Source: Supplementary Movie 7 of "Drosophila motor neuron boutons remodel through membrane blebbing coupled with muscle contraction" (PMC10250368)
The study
The authors partly dissect living, unanaesthetised third-instar Drosophila larvae, depolarise them with high-potassium saline, and film motor neuron terminals on body-wall muscle to learn how new synaptic boutons (rounded axon swellings) arise and what the cytoskeleton and muscle contribute.

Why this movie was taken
It is one of several two-marker recordings of membrane and F-actin in the same terminal, here after high-K+ stimulation. NSyb-Gal4 drives both markers in all neurons. Left panel, labelled Membrane: CD4-GFP, neuronal membrane. Right panel, labelled F-actin: Lifeact-Ruby, filamentous actin. Both panels are greyscale and show the same field. Muscle is unlabelled but can still contract, so the preparation may move. An arrow added by the authors marks a site of interest. Spinning-disk confocal, probably maximum projections. The printed clock runs 00:00 to 10:02, read as min:s (about 3.5 s per frame over 173 frames); zero is the start of the clip, not of stimulation. No scale bar is visible in the frames supplied.

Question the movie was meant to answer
Does the shape of the terminal's membrane change after stimulation, how fast, and where is F-actin relative to any change?

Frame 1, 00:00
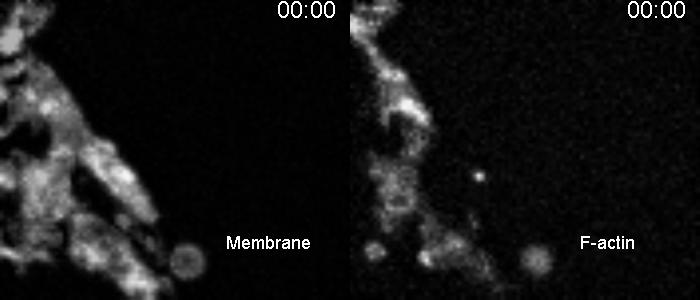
A motor neuron terminal lies on larval body-wall muscle, its axon branches swollen into boutons that release glutamate onto the muscle. High K+ depolarises the axon, opens voltage-gated calcium channels and drives vesicle release. In dissected larvae, patterned high-K+ stimulation is known to add new boutons within half an hour, initially lacking postsynaptic specialisations (PMC6709223). The membrane must then bulge outward, either pushed by actin polymerisation or inflated by internal pressure, perhaps raised by muscle contraction, where the actin cortex is weak. CD4-GFP shows the neuron's outline and Lifeact-Ruby its F-actin, so together they can help separate these options.

The terminal is already stimulated but its history is hidden, so this is a reference state rather than a resting one. CD4-GFP shows crowded branches, one tapering to a blunt free end. F-actin is patchy: it concentrates in a bright band upstream of that branch and in patches along neighbouring ones, yet the tapering branch shows no Lifeact-Ruby above background apart from a single punctum, despite strong membrane signal. Either little F-actin or little reporter is present there, so darkness in anything growing from it will be hard to interpret. Beyond the branch tip sits a round, rim-labelled bouton containing diffuse F-actin; a very faint membrane strand reaches it, and it may have formed before the clip began. No shape change can be judged yet.

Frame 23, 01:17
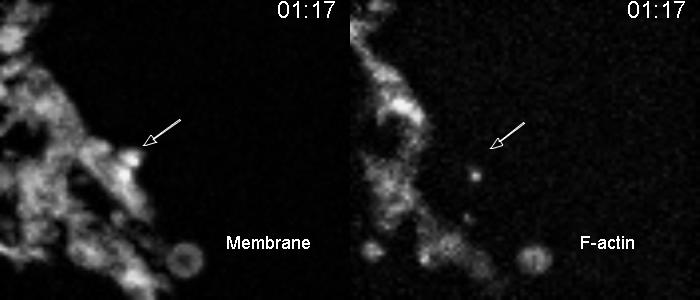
The tapering branch is starting to push out a bud from its flank, not from its growing tip. The membrane there is smooth at 00:38; a small nub appears by 00:52 and is a rounded knob on a short base by 01:17. CD4-GFP brightens in the knob and in the shaft directly beneath it while the shaft just upstream dims by about a quarter, so membrane and cytoplasm may be moving into the bud from there. The branch's own tip dims before the nub appears but has recovered by 01:17, so it is not being drained yet and that dip was probably focus.

Lifeact-Ruby shows no detectable F-actin in the knob. The punctum lies in the shaft near its base, was there before the bud and does not spread into it. A protrusion driven by actin polymerisation should carry F-actin toward its tip, so the absence leans toward pressure-driven blebbing where the cortex is weak. The lean is modest, because the parent branch was equally dark before budding and may simply carry little reporter. The punctum might mark an anchor or edge of the site. Neighbouring branches do not jump as the bud emerges, so no abrupt muscle contraction accompanies it.

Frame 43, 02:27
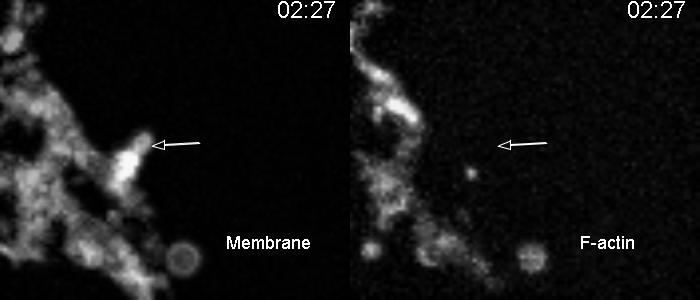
The bud keeps growing, in two steps, as the branch around it empties. Between 01:17 and 01:52 the knob swells and fuses with the bright spot at its base into one stout column. A narrower, dimmer extension then emerges from the column's outer end at about 02:02 and lengthens to a rounded tip by 02:27. Meanwhile the original branch tip and the shaft just upstream fade, so membrane and cytoplasm are probably flowing into the outgrowth, although reorientation of the branch could also stack membrane there.

F-actin still does not enter the outgrowth detectably. The punctum stays near the column's base, drifting slightly with it. In other cells, blebs usually rebuild an actin cortex within about a minute; this bud is over 90 seconds old, so a still-weak cortex might let pressure push out a second bulge. The finger-like shape is less typical of a bleb, and unlabelled microtubules could contribute. The neighbouring round bouton is unchanged, so remodelling is local.

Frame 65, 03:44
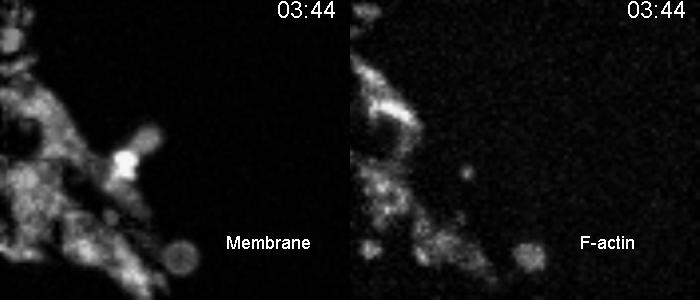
The outgrowth switches from lengthening to swelling, and its end begins to look like a bouton. Until about 03:05 it advances as a narrow finger. Its tip then gains little length but widens, becoming a rounded knob by 03:44, at about four-fifths of the diameter of the neighbouring round bouton. That rounding weakens my earlier reservation that the finger shape was unlike a bleb: internal pressure would inflate a weakly supported tip in this way.

The column at its base shortens into a compact, very bright block. It includes the first bud, so the knob is better seen as a second bouton forming on the end of the first than as the same one growing. CD4-GFP dims by about a quarter in the knob as it widens, but the neighbouring bouton's rim blurs at the same time, so focus is the likelier cause than membrane thinning. The parent shaft keeps fading slowly, as if still supplying the outgrowth or turning out of the plane.

Lifeact-Ruby still detects no F-actin in the knob, and the punctum stays at the base. Swelling therefore proceeds without visible actin assembly at the tip.

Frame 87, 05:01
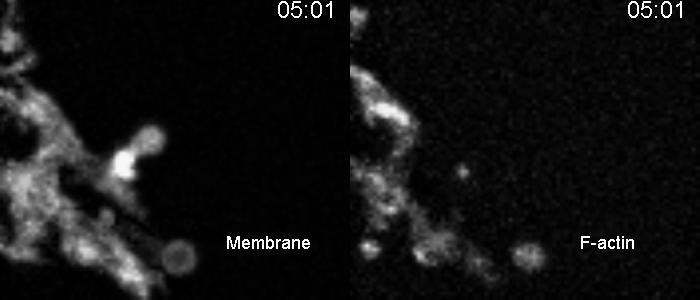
The outgrowth has nearly stopped lengthening and is settling into a bouton-like shape. Its end rounds into a fuller bulb, now close to the neighbouring round bouton in diameter, with a slight waist by 05:01 where it meets the bright base. It gains only about a tenth in length over this interval. This is gradual, unlike the earlier fast extension, as expected if the driving pressure is falling or is now balanced by membrane tension.

CD4-GFP recovers in the bulb and then begins to dip again, while the neighbouring bouton's rim sharpens and softens in step. Brightness is therefore following focus and cannot be used to read membrane passing from base to bulb; the widening of the bulb is the firmer evidence that it is still filling.

F-actin remains undetectable in the bulb, and the punctum stays at the base, its brightness only fluctuating. In other cells a bleb's new cortex retracts it over one to two minutes (PMC4632591); this outgrowth began over four minutes ago and has not retracted. It therefore seems to be bleb-like in how it forms but stable afterwards, perhaps held by microtubules, adhesion or a cortex that Lifeact-Ruby does not reveal. The neighbouring round bouton keeps its size and F-actin.

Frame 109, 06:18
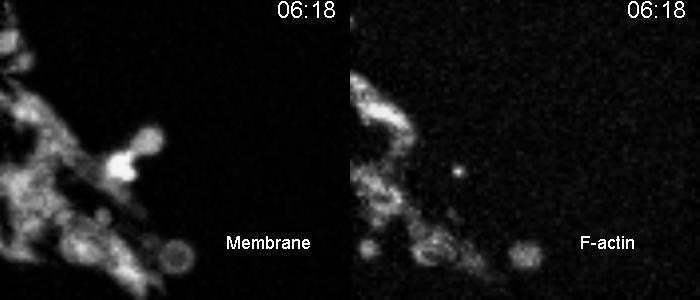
The new bouton holds its shape rather than growing or retracting, while the membrane at its base keeps rearranging. The bulb stays about the same size, and its junction with the base narrows to about half the bulb's width by 06:18, making it look more like a separate varicosity. Its persistence over this time strengthens the case for stabilisation after the initial bleb-like outgrowth.

The base broadens and becomes lobed. The old branch tip beyond it stays in place as a faint tail, brightening and fading without clearly shortening, so there is no sign that the remnant is being drawn into the base. CD4-GFP in the bulb dips around 05:25–05:39 and then recovers without a matching size change, and the neighbouring bouton's rim softens and sharpens with it; this is focus, not membrane moving in or out.

Lifeact-Ruby still reveals no F-actin in the bulb or neck. The punctum stays with the base, so no visible actin ring accompanies the narrowing.

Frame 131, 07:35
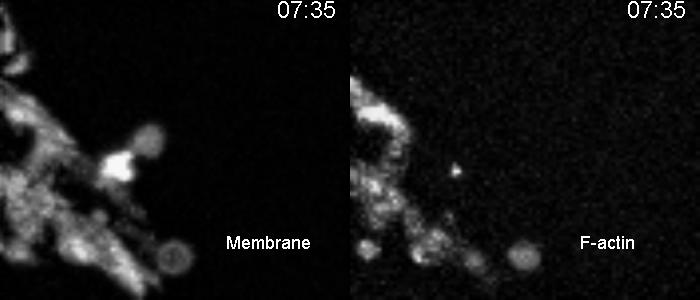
The new bouton stays in place and swells a little more, its bulb widening by roughly a tenth to match the neighbouring round bouton. The neck does not follow: it holds the width it had reached at 06:18, neither widening nor pinching, so the bulb is inflating behind a stable constriction. That asymmetry suggests a collar of stiffer membrane or cortex at the neck, though none is visible.

CD4-GFP in the bulb dims from about 06:42 to 07:35, but the same rise and fall has recurred about every two minutes and the neighbouring bouton's rim softens with it, so this reports focus rather than membrane stretched over a larger volume. The base remains compact and lobed, as if holding folded membrane or the first bud; it is at the top of the display range, so its own changes in brightness are hidden. The old branch tip persists as a faint, beaded tail. The faint strand reaching the neighbouring round bouton is a separate process that has been there since the start.

Lifeact-Ruby still detects no F-actin in the bulb, now more than six minutes after budding began, and the punctum stays at the base. Persistence therefore does not require a cortex visible with this probe.

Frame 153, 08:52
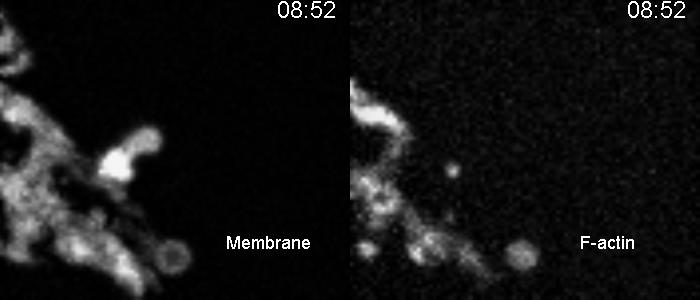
The new bouton stays round for about another minute, then changes shape quickly: between about 08:45 and 08:52 its bulb narrows by about a tenth and its neck starts to open from half to about two-thirds of the bulb's width, giving a stubby, bent finger. The tip barely moves back, so this looks like cytoplasm shifting from bulb into neck, as if a constriction has given way, rather than retraction. The change is confined to the outgrowth: neighbouring branches and the round bouton do not jump, so a muscle twitch is unlikely, though the outgrowth itself could have rotated.

CD4-GFP in the bulb recovers before the change, again in step with focus, and does not rise further as the bulb narrows, so brightness adds nothing about how much membrane encloses it.

Lifeact-Ruby shows no F-actin in bulb or neck during this change. Classic bleb retraction uses an actomyosin cortex; none is detectable here, so a change in pressure or membrane tension is a possible cause, but an unseen contractile or cortical change is not excluded. The punctum stays at the base. The bud is stable in that it persists, but its shape remains labile.

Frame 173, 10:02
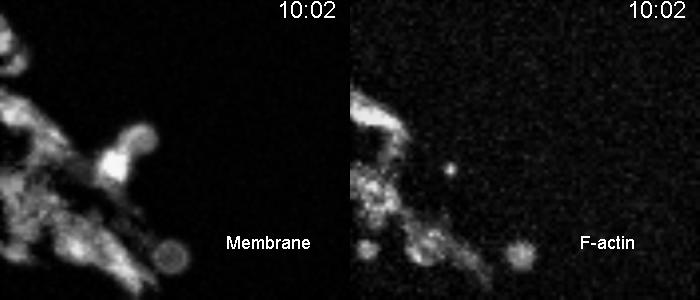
The new bouton settles into a broader-necked form. Its neck goes on opening until about 09:10 and stays open, ending at about three-quarters of the bulb's width, where a minute and a half earlier it was about half. The bulb meanwhile regains part of the width it lost, and by 10:02 is again a round end on a short, broad neck, with its tip slightly nearer the base. Only the bulb narrowing reverses; the neck opening lasts to the end of the clip. The outgrowth's overall outline does not shrink, so cytoplasm has probably spread more evenly between bulb and neck rather than drained back, though rotation of a bent process could mimic some of this.

CD4-GFP in the bulb dips around 09:40 and starts to recover, another turn of the focus cycle, so it does not show membrane being stretched as the bulb refills.

Lifeact-Ruby still detects no F-actin in the bulb about nine minutes after budding began, and the punctum remains at the base. The parent branch is just as dark, whereas the neighbouring round bouton contains F-actin. The outgrowth's shape, speed and rounding fit pressure-driven, bleb-like budding, but the missing F-actin is weak support because the reporter may be scarce in this branch, and pressure is not measured.

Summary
High K+ depolarises the motor neuron, opening calcium channels and driving glutamate release; strong stimulation is also known to add boutons within half an hour (PMC6709223). Here an already stimulated terminal forms two swellings in sequence from the flank of a branch with little detectable F-actin. A nub appears by 00:52, becomes a knob by 01:17 and merges with the bright shaft beneath it into a column by 01:52. A narrow finger then extends from the column's outer end (about 02:02–02:27) and rounds into a bulb by 03:44–05:01, reaching the size of the neighbouring round bouton, without the first bud retracting. The parent shaft and original tip fade but persist, so some membrane and cytoplasm probably move into the outgrowth. The bulb persists but remains labile: its neck narrows to about half the bulb's width, then opens abruptly at about 08:45–09:10 and stays open. Lifeact-Ruby marks a punctum at the base and F-actin in neighbouring branches, but never detectably in the bulb or its parent branch. Shape and speed fit pressure-driven, bleb-like budding, perhaps where the cortex is weak. The source of pressure is not shown, and no abrupt muscle contraction accompanies budding.

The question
The movie answers partly. Membrane shape clearly changes: compare the smooth branch at 00:00 with the finger at 02:27, the bulb at 05:01 and the broad-necked bouton at 10:02. Budding takes tens of seconds and rounding a few minutes. F-actin is detectable only as a punctum at the base, not in the bulb, throughout. That argues only weakly against an actin-filled protrusion, because the parent branch shows no Lifeact-Ruby above background even before budding, so the reporter may be scarce there. Changes in CD4-GFP brightness of the bulb, recurring about every two minutes, follow focus, which the neighbouring bouton shares, and do not report membrane flow. Delay from stimulation, and whether stimulation caused the event, cannot be judged: the clip lacks stimulus onset and an unstimulated comparison.

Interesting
First, the F-actin punctum precedes the bud and stays at its base. It could mark an anchor, an endocytic patch or the edge of a weak cortex. Confidence is high in its persistence and low in its role, with one event. Testing: map puncta before stimulation across many terminals, then laser-ablate them or label endocytic proteins.

Second, the neck narrows over minutes while the bulb keeps its size or swells, then opens within about 25 seconds and stays open as the bulb narrows and partly refills. A constriction may have given way, letting cytoplasm even out between bulb and neck. Confidence is moderate that the outline changed, as neighbouring branches did not jump, and low in the cause, because rotation could mimic part of it. Testing: fast volumetric imaging with a cytosolic volume marker, together with myosin or septin labels at the neck.

Third, the new bulb shows no F-actin after about nine minutes, whereas in two sister recordings (Movies 6 and 8), whose parent branches carry Lifeact-Ruby, the signal becomes visible in new buds within about a minute or two. Either this bouton delays its cortex or its branch lacks reporter; the equally dark parent favours the second. Confidence is moderate that the contrast is real and low in its meaning. Testing: endogenously tagged actin, with a cytosolic reporter in the same channel to show whether the branch expresses it.

